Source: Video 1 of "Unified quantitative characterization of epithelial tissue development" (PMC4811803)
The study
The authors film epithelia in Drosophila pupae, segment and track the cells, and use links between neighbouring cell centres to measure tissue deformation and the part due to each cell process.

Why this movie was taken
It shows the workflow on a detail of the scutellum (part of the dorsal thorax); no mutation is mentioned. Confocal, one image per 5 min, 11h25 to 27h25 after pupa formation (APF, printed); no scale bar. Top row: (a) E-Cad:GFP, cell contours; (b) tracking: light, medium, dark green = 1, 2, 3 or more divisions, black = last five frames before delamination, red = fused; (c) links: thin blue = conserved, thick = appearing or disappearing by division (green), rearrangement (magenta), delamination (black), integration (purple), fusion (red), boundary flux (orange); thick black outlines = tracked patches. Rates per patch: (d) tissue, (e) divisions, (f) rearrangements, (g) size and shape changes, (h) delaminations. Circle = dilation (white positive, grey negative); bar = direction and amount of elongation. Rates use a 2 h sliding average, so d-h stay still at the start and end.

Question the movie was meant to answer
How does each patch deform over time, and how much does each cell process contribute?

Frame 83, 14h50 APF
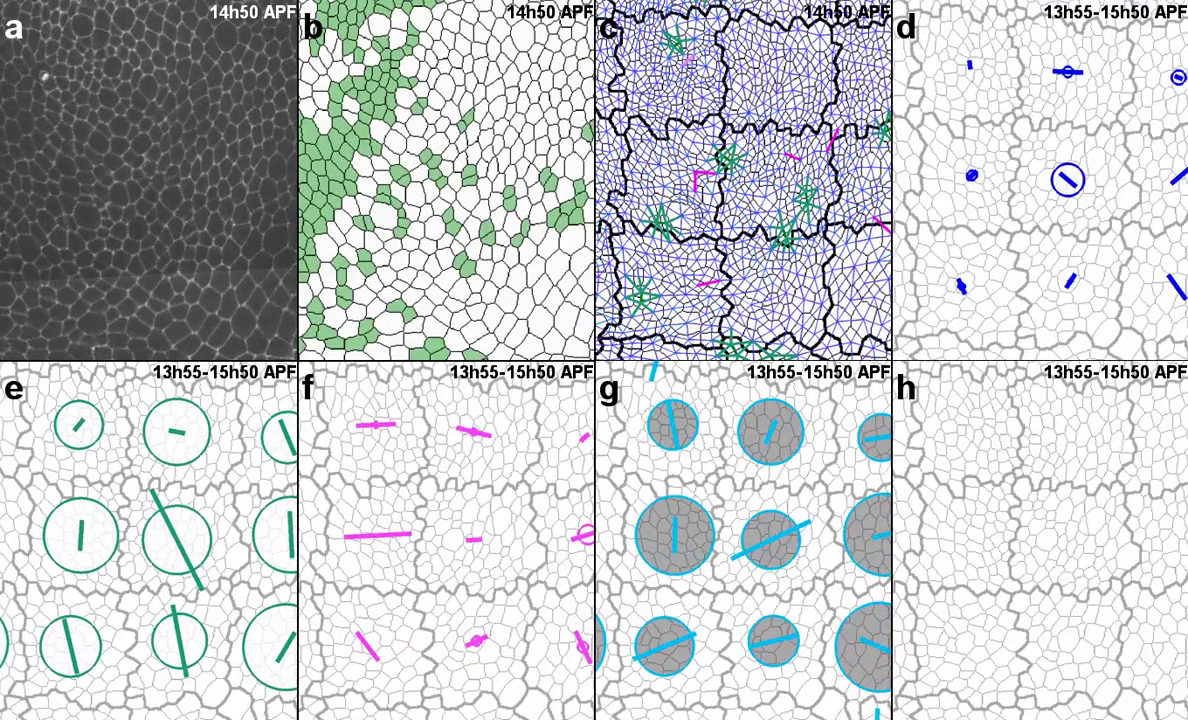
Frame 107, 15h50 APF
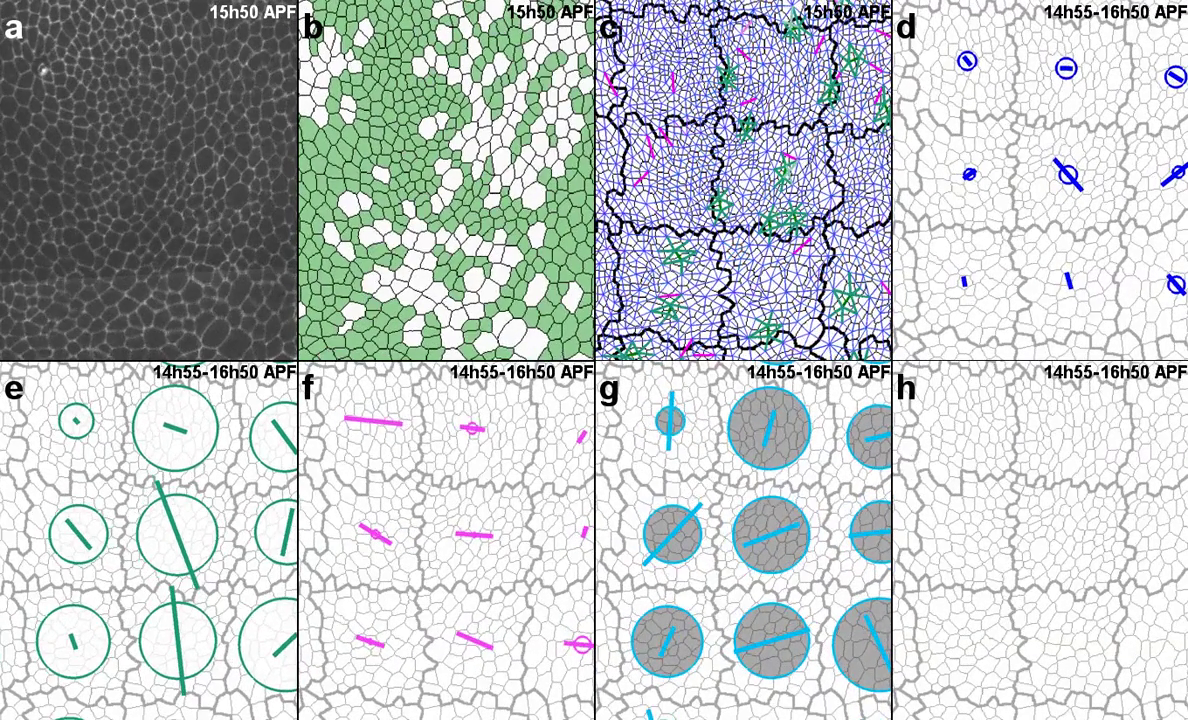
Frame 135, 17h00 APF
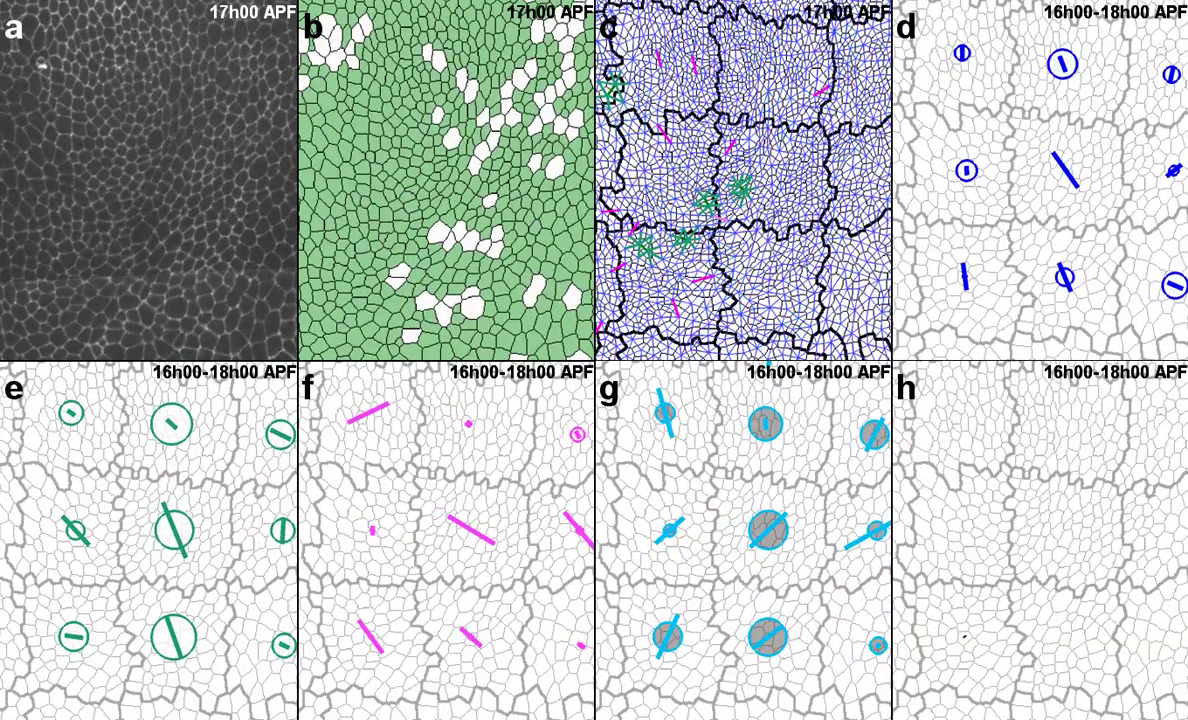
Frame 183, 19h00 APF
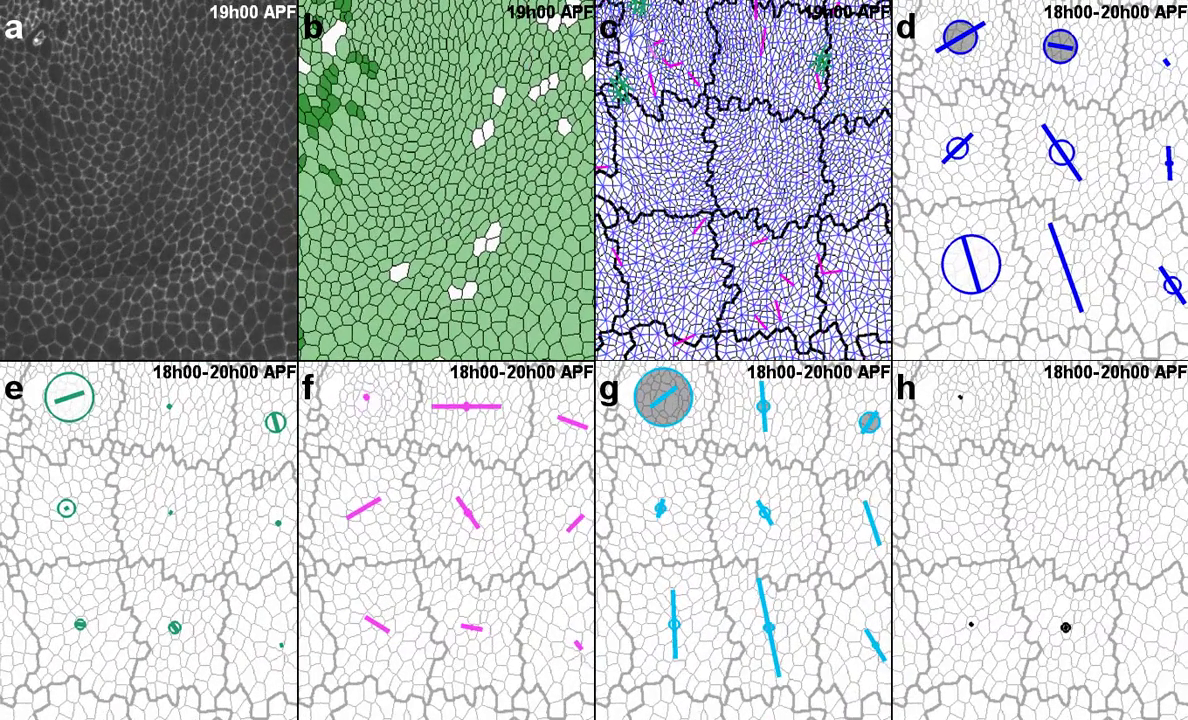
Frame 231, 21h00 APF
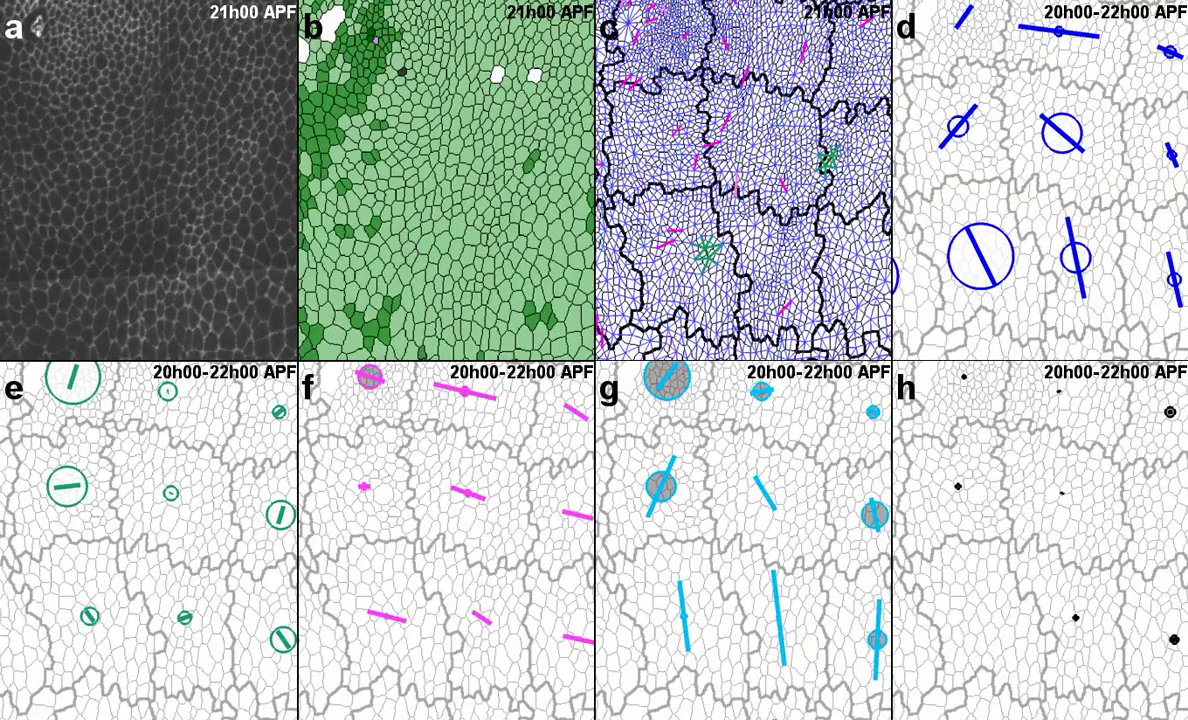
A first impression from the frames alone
The earliest delaminations sit beside undivided cells, two of them apparently beside the same one. Seen: cells marked for loss at 17h20 and 17h45 lie against what looks like the same persistent undivided cell. That cell is no longer in the undivided class by 19h00. The cells marked at about 18h40 and 20h05 also lie beside members of the undivided group. Undivided cells are by then a small minority, so repeated adjacency is unexpected. Inference: large G2-held cells might displace or outcompete small divided neighbours, loss may target a particular post-mitotic sister pair, or both cell types may mark a local stress or signalling state. The sample is very small, and other losses at about 19h35-20h05 are not beside undivided cells.

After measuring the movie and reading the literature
Early lost cells are two pairs of sisters
In one developing fly thorax, the first four cells lost from the lower part of the movie are two pairs of sister cells, lost 1 h 40 min to 4 h 40 min after birth; three of the four touch a not-yet-divided cell when first marked, which is not clearly more than neighbouring cells do.

The needed tests that could not be done come first: no second animal could be measured, and nothing in E-Cad reports cause. All below is from one pupa.

The first reader saw early delaminating cells beside cells that had not yet divided, two apparently beside the same one. Three of the four cells do touch an undivided cell when first marked. The second does not, then or at any tracked sample since birth; it sits one cell further down. The fourth loses its contact before it is gone, because the undivided neighbour divides.

Is three of four surprising? Each undivided cell touches several neighbours, so 27 to 44% of nearby divided cells touch one. The local expectation is 1.4, and three or more has probability 0.13. Over all nine early losses, 5 of 9 touch against 2.3 expected locally, P=0.04. That counts in favour of the first reader, but the five cells come from three sister pairs, so it is weaker than it looks.

The four cells are two pairs of sisters. Losses 1 and 2 are the two daughters of a mitosis at about 15h45; losses 3 and 4 are the two daughters of another at about 15h30. Raw E-Cad shows both mitoses and the closures. The first reader listed loss of a sister pair as one possibility, and this part is supported. Displacement by G2-held cells is not: no cell-cycle state was seen, and contact is close to chance.

Do sisters die together more often in general? Two more pairs were confirmed by eye, at frames 211-221 and 293-303. With one rule for all neighbours, 4 of 35 sister neighbours were later lost, against 4 of 193 others; matching for area gives p=0.02. But two of the four are the pairs that raised the question. Without them the excess is about p=0.2. An earlier, less clean run gave p=0.16 and 0.08. And 31 of 35 sister neighbours were not seen lost. So the sister identity of the four cells is firm, and a general sister effect is only suggested. All four were very small before loss (2nd to 9th percentile), so crowding may suffice.

The paper plots delamination only per patch and mentions sisters only for division orientation. The nearest opened study concerns caspase memory in the same tissue; pairing by birth was not found in print in seven searches. The authors' full tracks from several pupae, comparing sisters with area-matched neighbours, would decide it.

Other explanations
1. Undivided (perhaps G2-held) cells displace or outcompete neighbours. For: 3 of 4 touch when first marked; 5 of 9 over all early losses, above the local expectation of 2.3 (P=0.04, not corrected for sister pairs). Against: loss 2 never touches one; losses at (72,44), (284,297) and (7,345) touch none; local chance for the original four gives P=0.13. About 0.1.
2. Local crowding or stress without lineage effect. For: all four are very small before loss; non-sister neighbours are also lost. Against: area-matched sister excess, which leans on the discovery pairs. About 0.45, compatible with the sister pairing itself.
3. Inherited state such as sublethal caspase activity or damage in the mother. For: both sisters lost 5 to 90 min apart in the four checked pairs. Against: 31 of 35 sister neighbours survive or are not seen lost. Untested by any reporter. About 0.25.
4. Error in the authors' tracking. Against: shrinking apices close in raw E-Cad. About 0.02.
5. Sensory-lineage cells leaving the surface; such small cells can mimic extrusion. Against: daughter areas 149/115 and 130/139 at birth are not strongly unequal. No fate marker. About 0.07.

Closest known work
Nearest opened: PMC13687027 (opened only at passages on sister, daughter, division, inherit). Past sublethal caspase exposure biases elimination in the pupal notum. Same tissue, possible mechanism; no hit for sister-pair loss. What is left as new is the pairing by birth.
PMC10323232 (opened by passages): extrusion detection in the notum; cites survival ERK in neighbours of dying cells, positive feedback on death, and small sensory cells as false extrusions. No sister passage returned.
PMC4811803 (source, opened by passages): patch rates only.
PMC12992536 (abstract only): midline compression promotes elimination. Crowding, not lineage.
PMC9233712 (abstract only): notum extrusions depend on caspases.
Seven searches of open titles and abstracts gave no paper on sister pairs or undivided neighbours in notum losses; paywalled or full-text-only reports could be missed.

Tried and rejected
Three segmentations that merged or missed black cells were discarded; a check fixed this and agrees with the zooms. Splitting touching black cells is still incomplete: the eye-checked pair at frames 293-303 is missed by both automated counts. An earlier hand correction that restored only sister pairs (7 of 53 against 12 of 291, p=0.016) is one-sided and withdrawn in favour of a check. The double loss at frames 307-317 is not counted: trackers disagree about its divisions. Pairs listed at 291/349, 299/333 and 329/331 were not checked by eye, and the first two did not return in the symmetric count. The nine-loss contact test is reported but not relied on, because sisters count twice. The Video 3 distance test was too insensitive. Losses at panel labels and the upper-left corner were excluded.

